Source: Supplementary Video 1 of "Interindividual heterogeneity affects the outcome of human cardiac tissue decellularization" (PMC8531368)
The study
The authors test four immersion-based detergent methods for removing cells from pieces of human left-ventricle myocardium, about 1 mm thick, and ask whether the remaining extracellular matrix can serve as a scaffold for cardiomyocytes derived from human induced pluripotent stem cells (hiPSC-CM, line DF19-9-11 T.H).

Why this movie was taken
It belongs to the recellularization test. Tissue decellularized with method D (1% SDS for 192 h, then 1% Triton-X-100 for 24 h; donor 4) was immobilized on coated coverslips, seeded with 1.25 million dissociated hiPSC-CM per scaffold, and filmed after 14 days of culture. Single greyscale panel, apparently transmitted light, with no fluorescent marker described. Nothing in the frames is labelled except the scale bar, 250 µm. The frame interval and playback speed are not stated. Overall image brightness differs between the first and last frames; the paper does not comment on this.

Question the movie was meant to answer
What, if any, activity does the recellularized tissue show at this stage of culture, and where in the field?

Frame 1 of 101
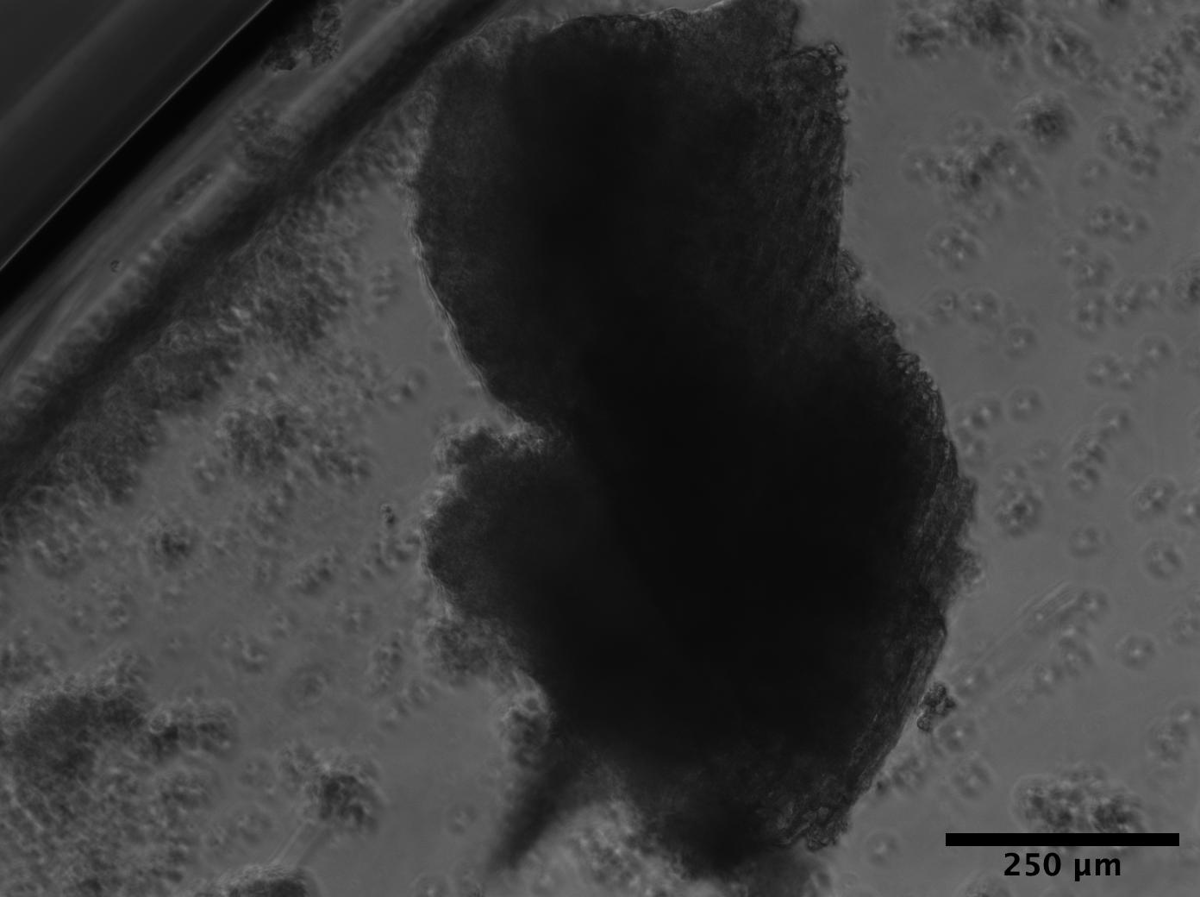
The system is a piece of human ventricular matrix, stripped of its own cells by detergent and reseeded two weeks earlier with hiPSC-derived cardiomyocytes. The collagen-rich matrix left by such protocols can offer adhesion sites and mechanical support, but it cannot contract, so any beating must come from the new cells. In hiPSC-CM generally, spontaneous depolarization opens L-type calcium channels, calcium release from the sarcoplasmic reticulum amplifies the signal, and sarcomeres shorten. Gap junctions pass the depolarization between neighbours, so a connected population can pull on its matrix as one. The movie tests whether these cells are alive, excitable and coupled well enough to deform the tissue, and where.

At this moment the dense body, roughly 0.9 mm long, is too thick to transmit much light, so cells in its core cannot be judged. Its margins are more informative: a cobbled, cell-like border and aligned strands along one flank suggest cells attached to or layered over fibrous matrix, though without a marker their identity is a guess. Rounded single cells and clumps surround it, probably cells that never spread or have died, and they provide useful references for tissue movement. One frame cannot show contraction or reveal the phase of a beat.

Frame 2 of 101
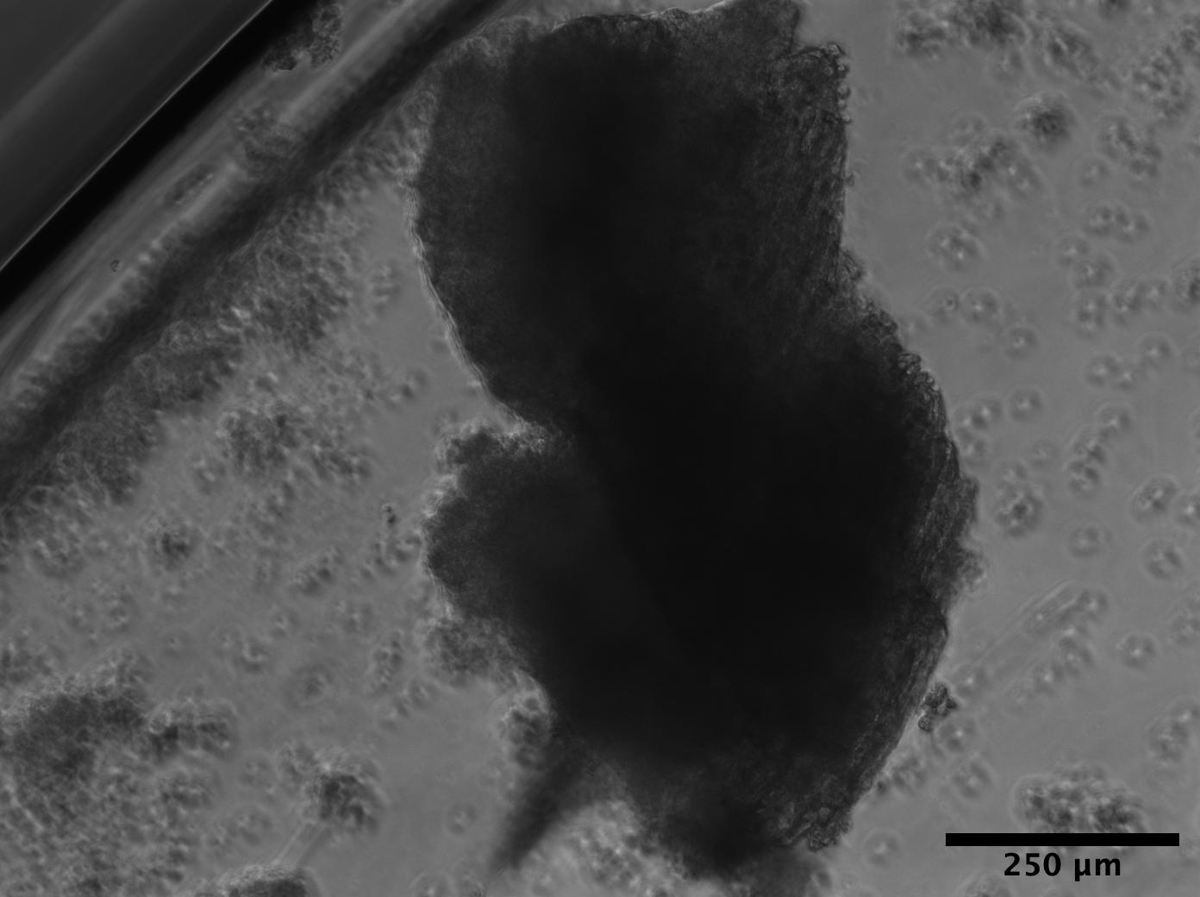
The recellularized tissue shows no contraction over this interval; it moves slightly the other way. The cobbled edge and strands of the free flank shift outward by 1–2 µm and the lower stalk swings outward by about 3 µm, while the loose rounded cells around them stay within a fraction of a micrometre. The opposite margin moves about a micrometre at most. Motion confined to the body, and largest at its free parts, is not stage drift. It could be attached hiPSC-CM finishing a relaxation as calcium returns to the sarcoplasmic reticulum and the elastic matrix re-lengthens, but one pair of frames cannot separate this from slow passive settling.

The tissue appears slightly more transparent, but the cell-free background brightens too, so this reports illumination rather than thinning. No inward stroke has yet been seen, so a beating population is not established. A shift of the margin that returns and repeats against the stationary loose cells would show it.

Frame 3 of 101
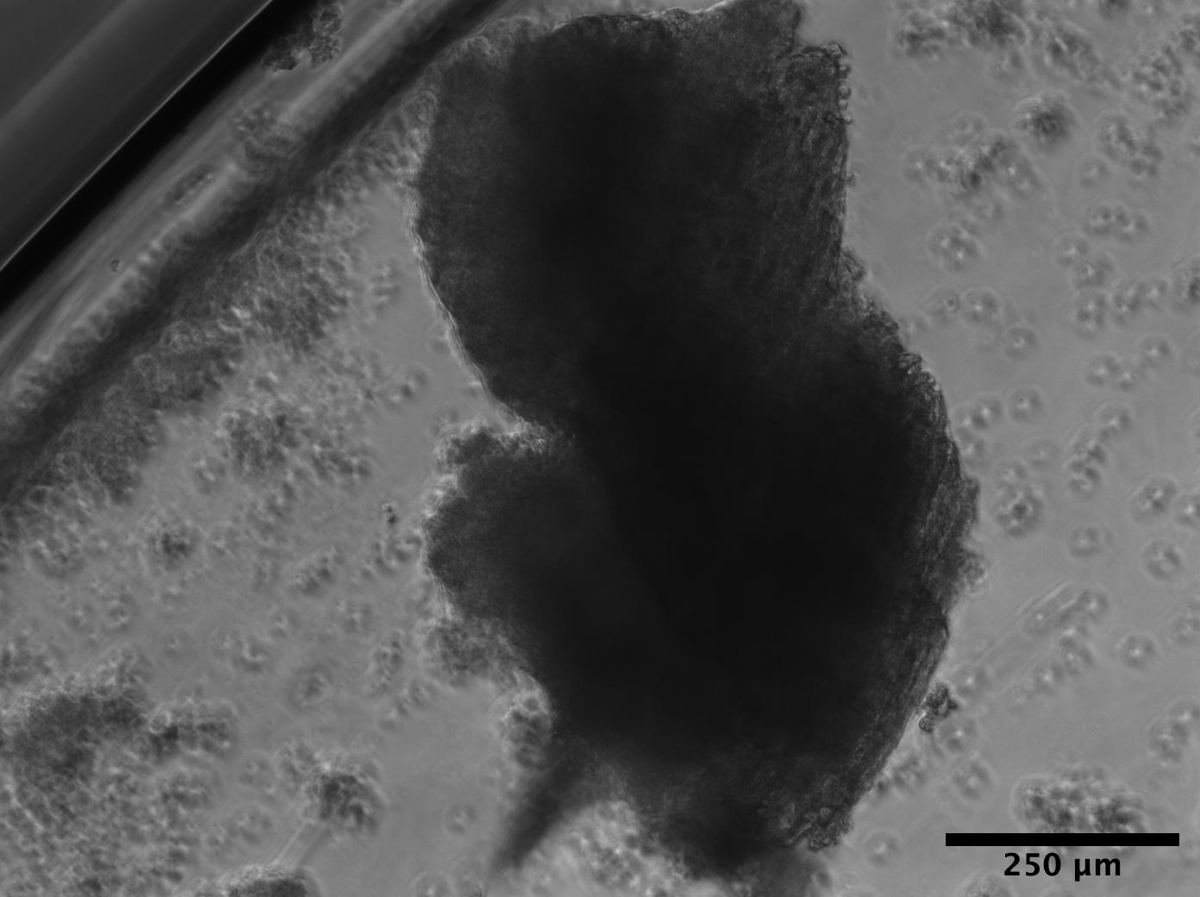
The recellularized tissue keeps creeping outward, still with no contraction. The free flank moves about another micrometre and the lower stalk nearly two, each roughly half of the previous step, while the loose rounded cells beyond stay put. The cobbled margin and aligned strands keep their shape and spacing, and the small clump against the lower flank follows by about a micrometre.

A slowing outward creep suits the last part of a relaxation: in the hiPSC-CM, few myosin crossbridges would remain engaged as cytosolic calcium falls, and the thick matrix would be losing its last stored tension. Passive settling of a soft body could look the same until an inward stroke is seen. The whole field is again slightly brighter, so the tissue's lighter look still reflects illumination.

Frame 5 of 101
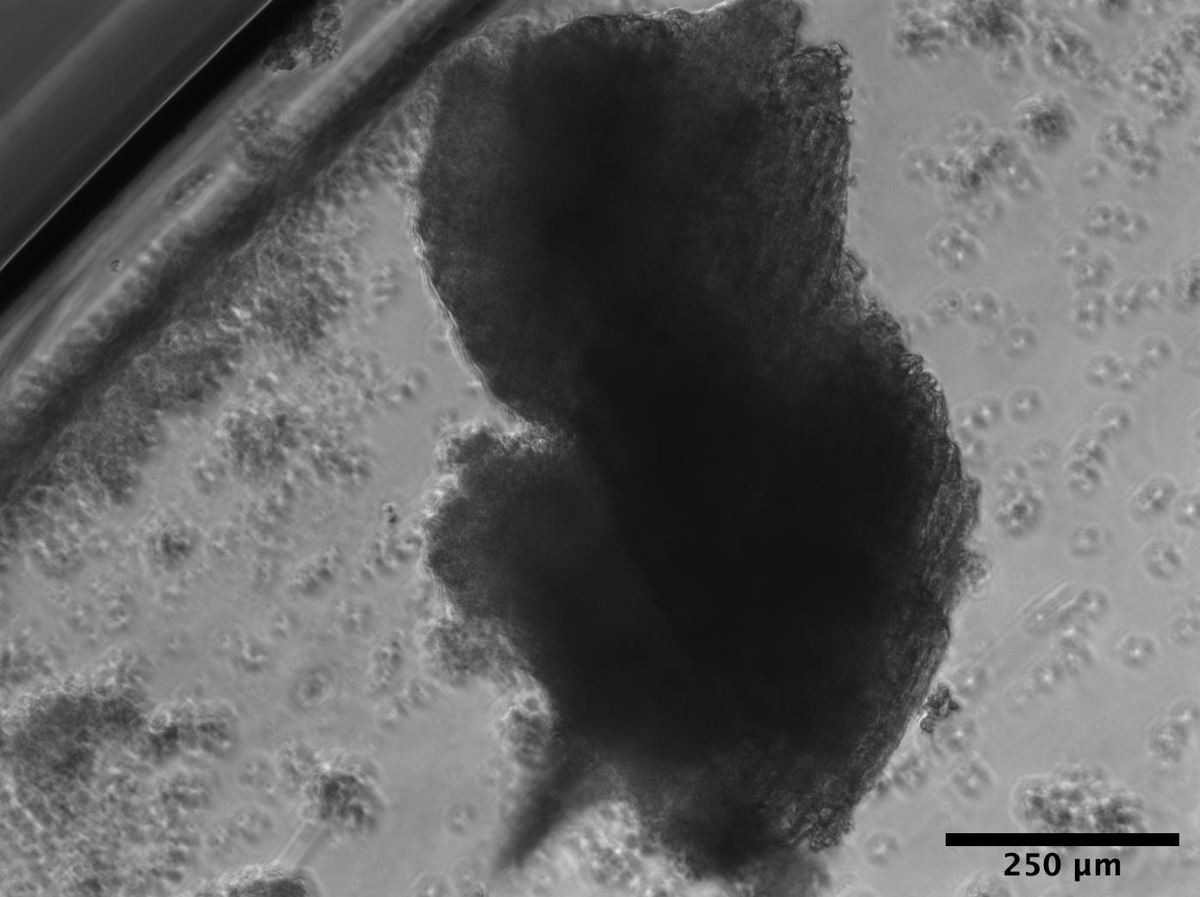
The recellularized tissue approaches rest, its outward creep still slowing. Over two frame steps the free flank moves about 1–2 µm farther outward, the stalk 2–3 µm and the attached clump about a micrometre, while the loose rounded cells beyond hold their places. The stalk's successive steps have fallen from about 3 µm to about 1 µm. This decelerating return suits passive recoil: attached hiPSC-CM nearly relaxed, calcium mostly pumped back into the sarcoplasmic reticulum, and the elastic matrix closing the last few micrometres to its resting shape. If so, a contraction ended before the movie began, but that stroke was not recorded.

The opposite margin and the notch between the lobes move by a micrometre or less, so the free flank and stalk remain the best places to detect activity. The tissue's lighter look again follows the brightening background.

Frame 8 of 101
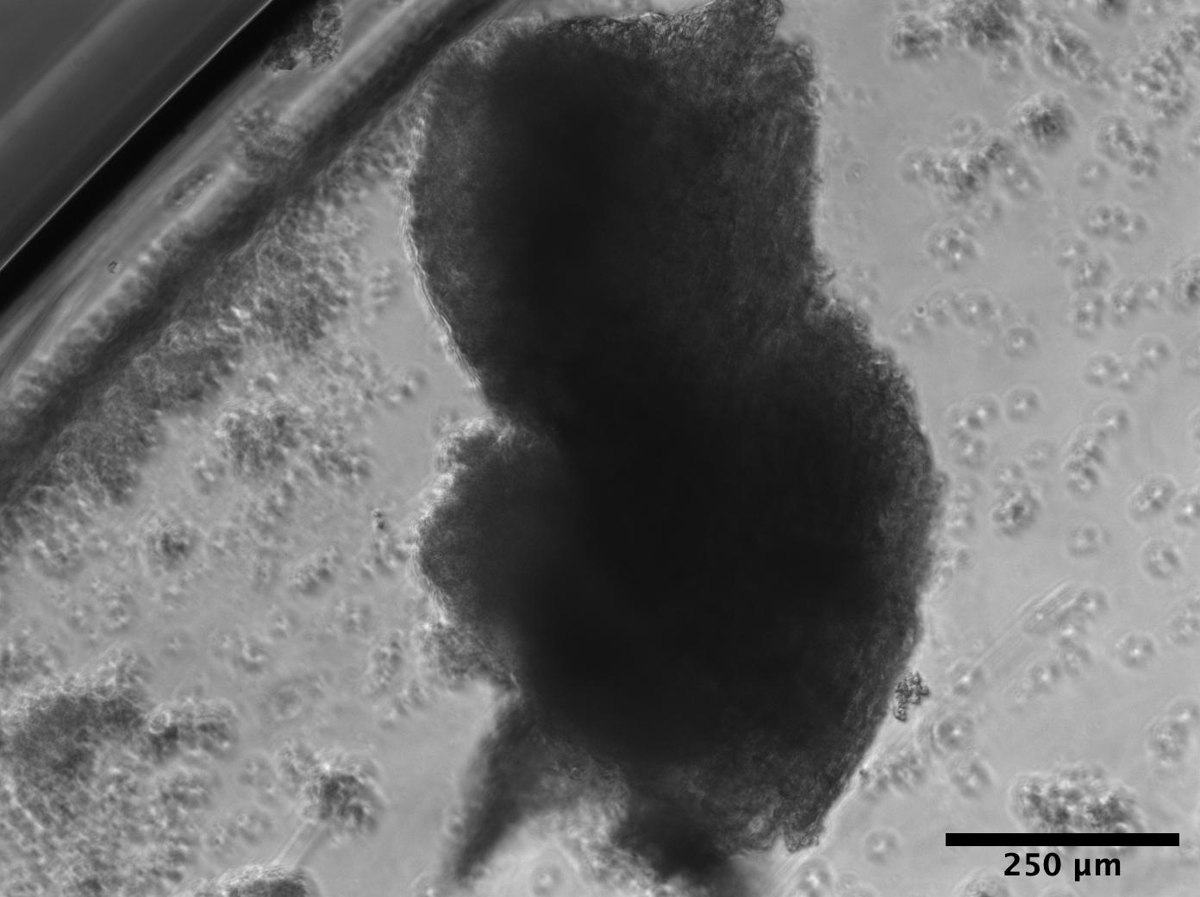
The recellularized tissue makes its first unmistakable stroke. After the outward creep fades almost to nothing, the body moves abruptly within a single frame step: the free flank jumps inward by roughly 30–40 µm and carries the small attached clump with it. The lower stalk swings farthest, about 55 µm. The opposite margin shifts the same way by only about 5–12 µm, so both lobes narrow by roughly 6% as well as move. Most loose cells nearby barely move, which rules out a stage jolt.

This abruptness fits a synchronized hiPSC-CM contraction, with calcium release engaging myosin crossbridges in many coupled cells at once and the elastic matrix transmitting their pull. The flank's strands lose sharpness as the stalk swings, so the body probably tilts or rotates about its attachments; part of the narrowing may be tilt. The source of the force within the opaque core remains hidden.

The earlier near-stillness now looks like the end of a relaxation and the rest between beats rather than quiescence, although passive displacement by fluid remains possible until the tissue recoils and repeats the stroke.

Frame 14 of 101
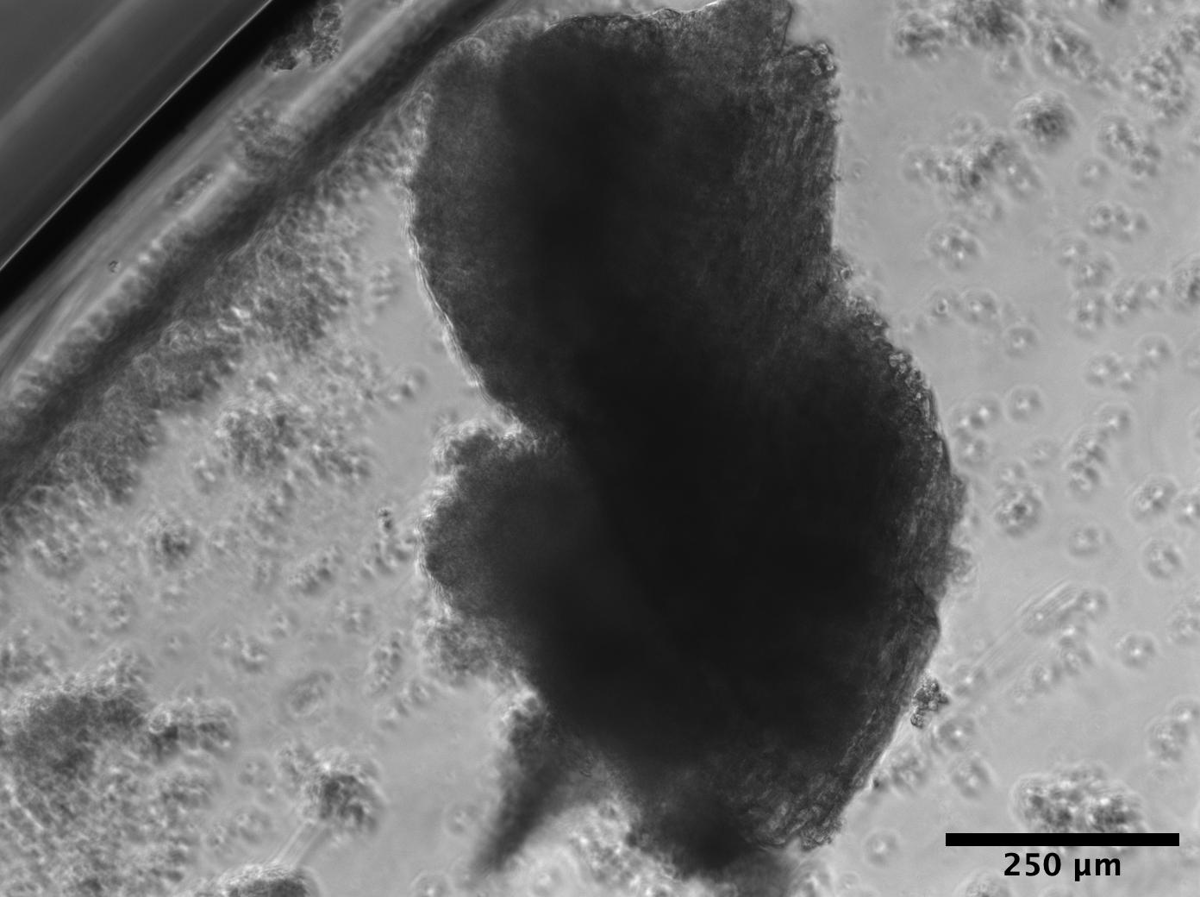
The recellularized tissue completes its contraction and then relaxes, tracing the asymmetric cycle expected of a heart-muscle twitch. The free flank first moves another 13–18 µm inward over two steps, most of it in the first, so the full stroke is about 45–60 µm and takes about three frames. It begins to slip back in the next step, then moves outward by 10–15 µm in each of the last three, ending about 20–25 µm beyond its position in the previous note with the small attached clump following. The stroke was abrupt but the return is slower: after near-synchronous activation, calcium must be pumped back into the sarcoplasmic reticulum and crossbridges detach before the stretched matrix can recoil.

The flank's strands and the upper margin sharpen again and the lower stalk swings back about 50 µm from its peak, so the body is also untilting. The opposite margin moves least, suggesting tighter anchorage there. Loose cells mostly stay put, making fluid displacement less likely, though only a repeat would establish rhythm. The flank remains 10–18 µm short of its earlier resting position, so relaxation is unfinished.

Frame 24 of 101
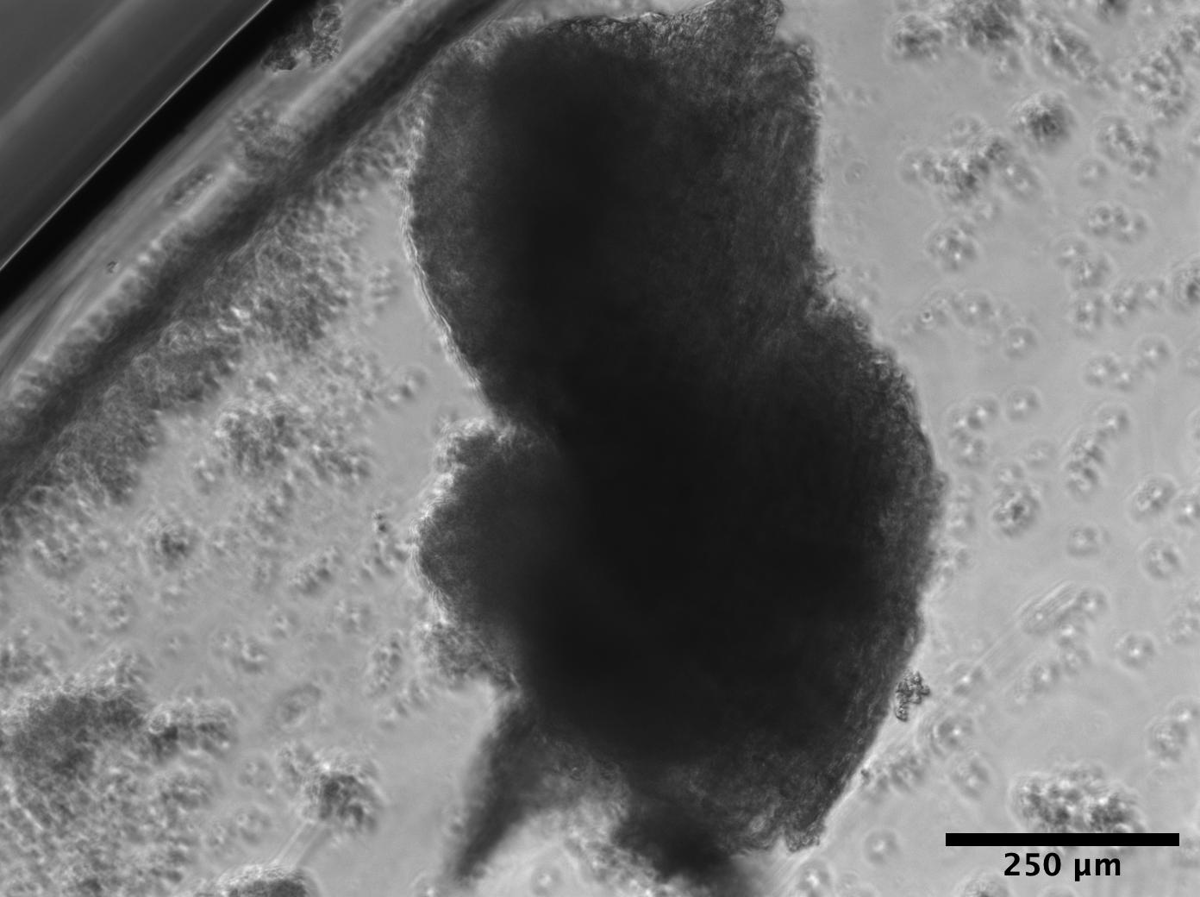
The recellularized tissue finishes relaxing, rests and then beats again, which establishes the earlier stroke as a repeating contraction. The free flank and its attached clump first recoil about another 10–18 µm outward, slowing to a near standstill as calcium is presumably cleared and crossbridges detach. In the last frame step alone they jump inward by roughly 30–40 µm, the same as the first stroke at its first frame. The stalk swings the same way and the flank's strands blur again, so the body repeats the same tilt against its attachments.

The same pattern of motion, while most loose cells stay in place, makes fluid displacement unlikely as the cause and points to hiPSC-CM activated together, probably through gap junctions. Their nearly identical pull suggests that much the same population is recruited each time. The strokes are 16 frames apart; no stimulation is described, so spontaneous pacemaking is likely. A single interval cannot show regularity, and the pacemaker site remains hidden.

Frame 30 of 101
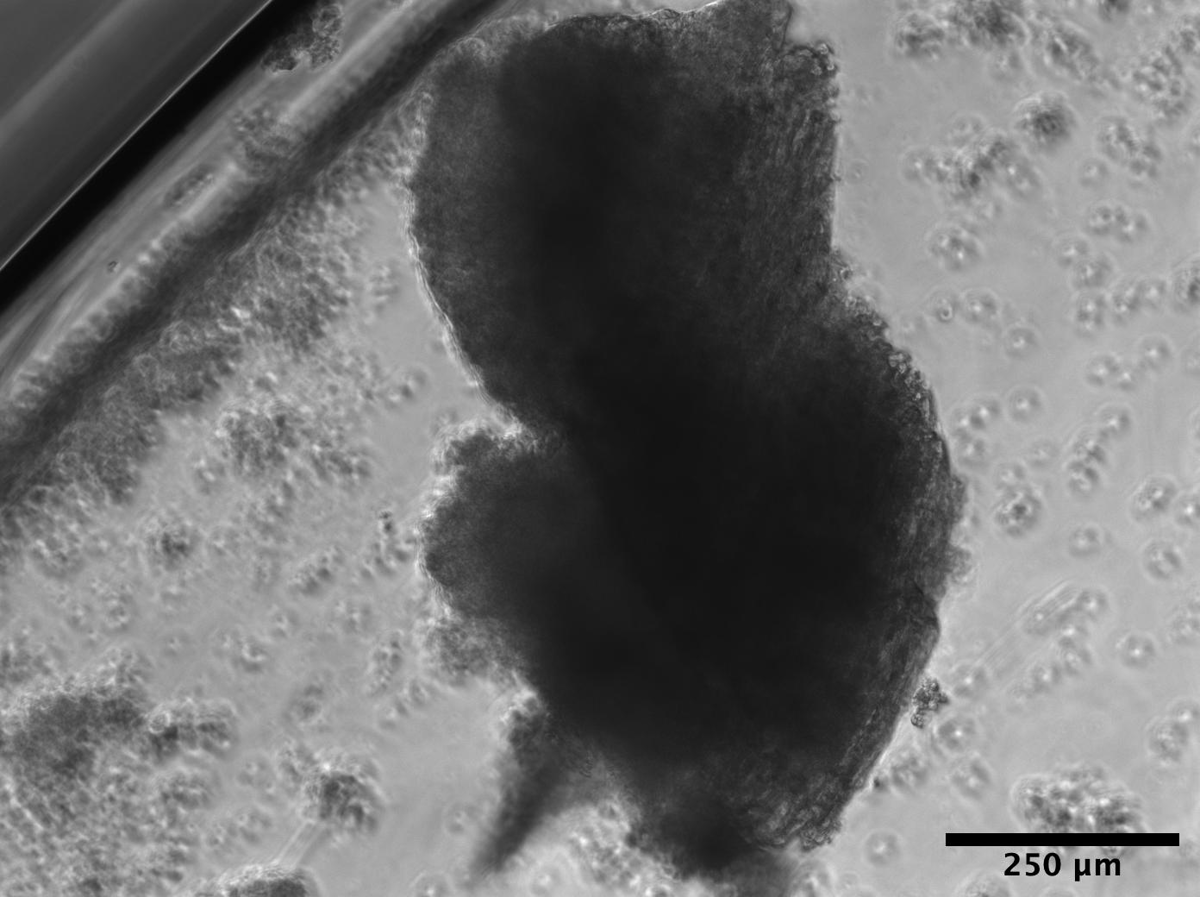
The recellularized tissue completes its second twitch and relaxes along nearly the same course as the first. The free flank moves about another 12–18 µm inward in the first frame step and gains only a few micrometres more in the next. It begins to return at the third step, recoils fastest at the fourth and fifth, about 10–16 µm each, and then more slowly, leaving the flank about 20–25 µm outside its position in the previous note. The strands regain sharpness and the stalk swings back, while the opposite margin moves only a few micrometres net, consistent with firmer attachment there.

The brief plateau probably reflects crossbridges still cycling while cytosolic calcium is high. As the sarcoplasmic reticulum and the sodium–calcium exchanger clear calcium, force falls and the elastic matrix pulls the tissue back; the slowing recoil fits declining elastic tension. The matching time courses suggest similar activation and relaxation in the hiPSC-CM on each beat. Most loose cells remain in place, so the recoil is the tissue's own. Only a third stroke can test whether the interval is regular.

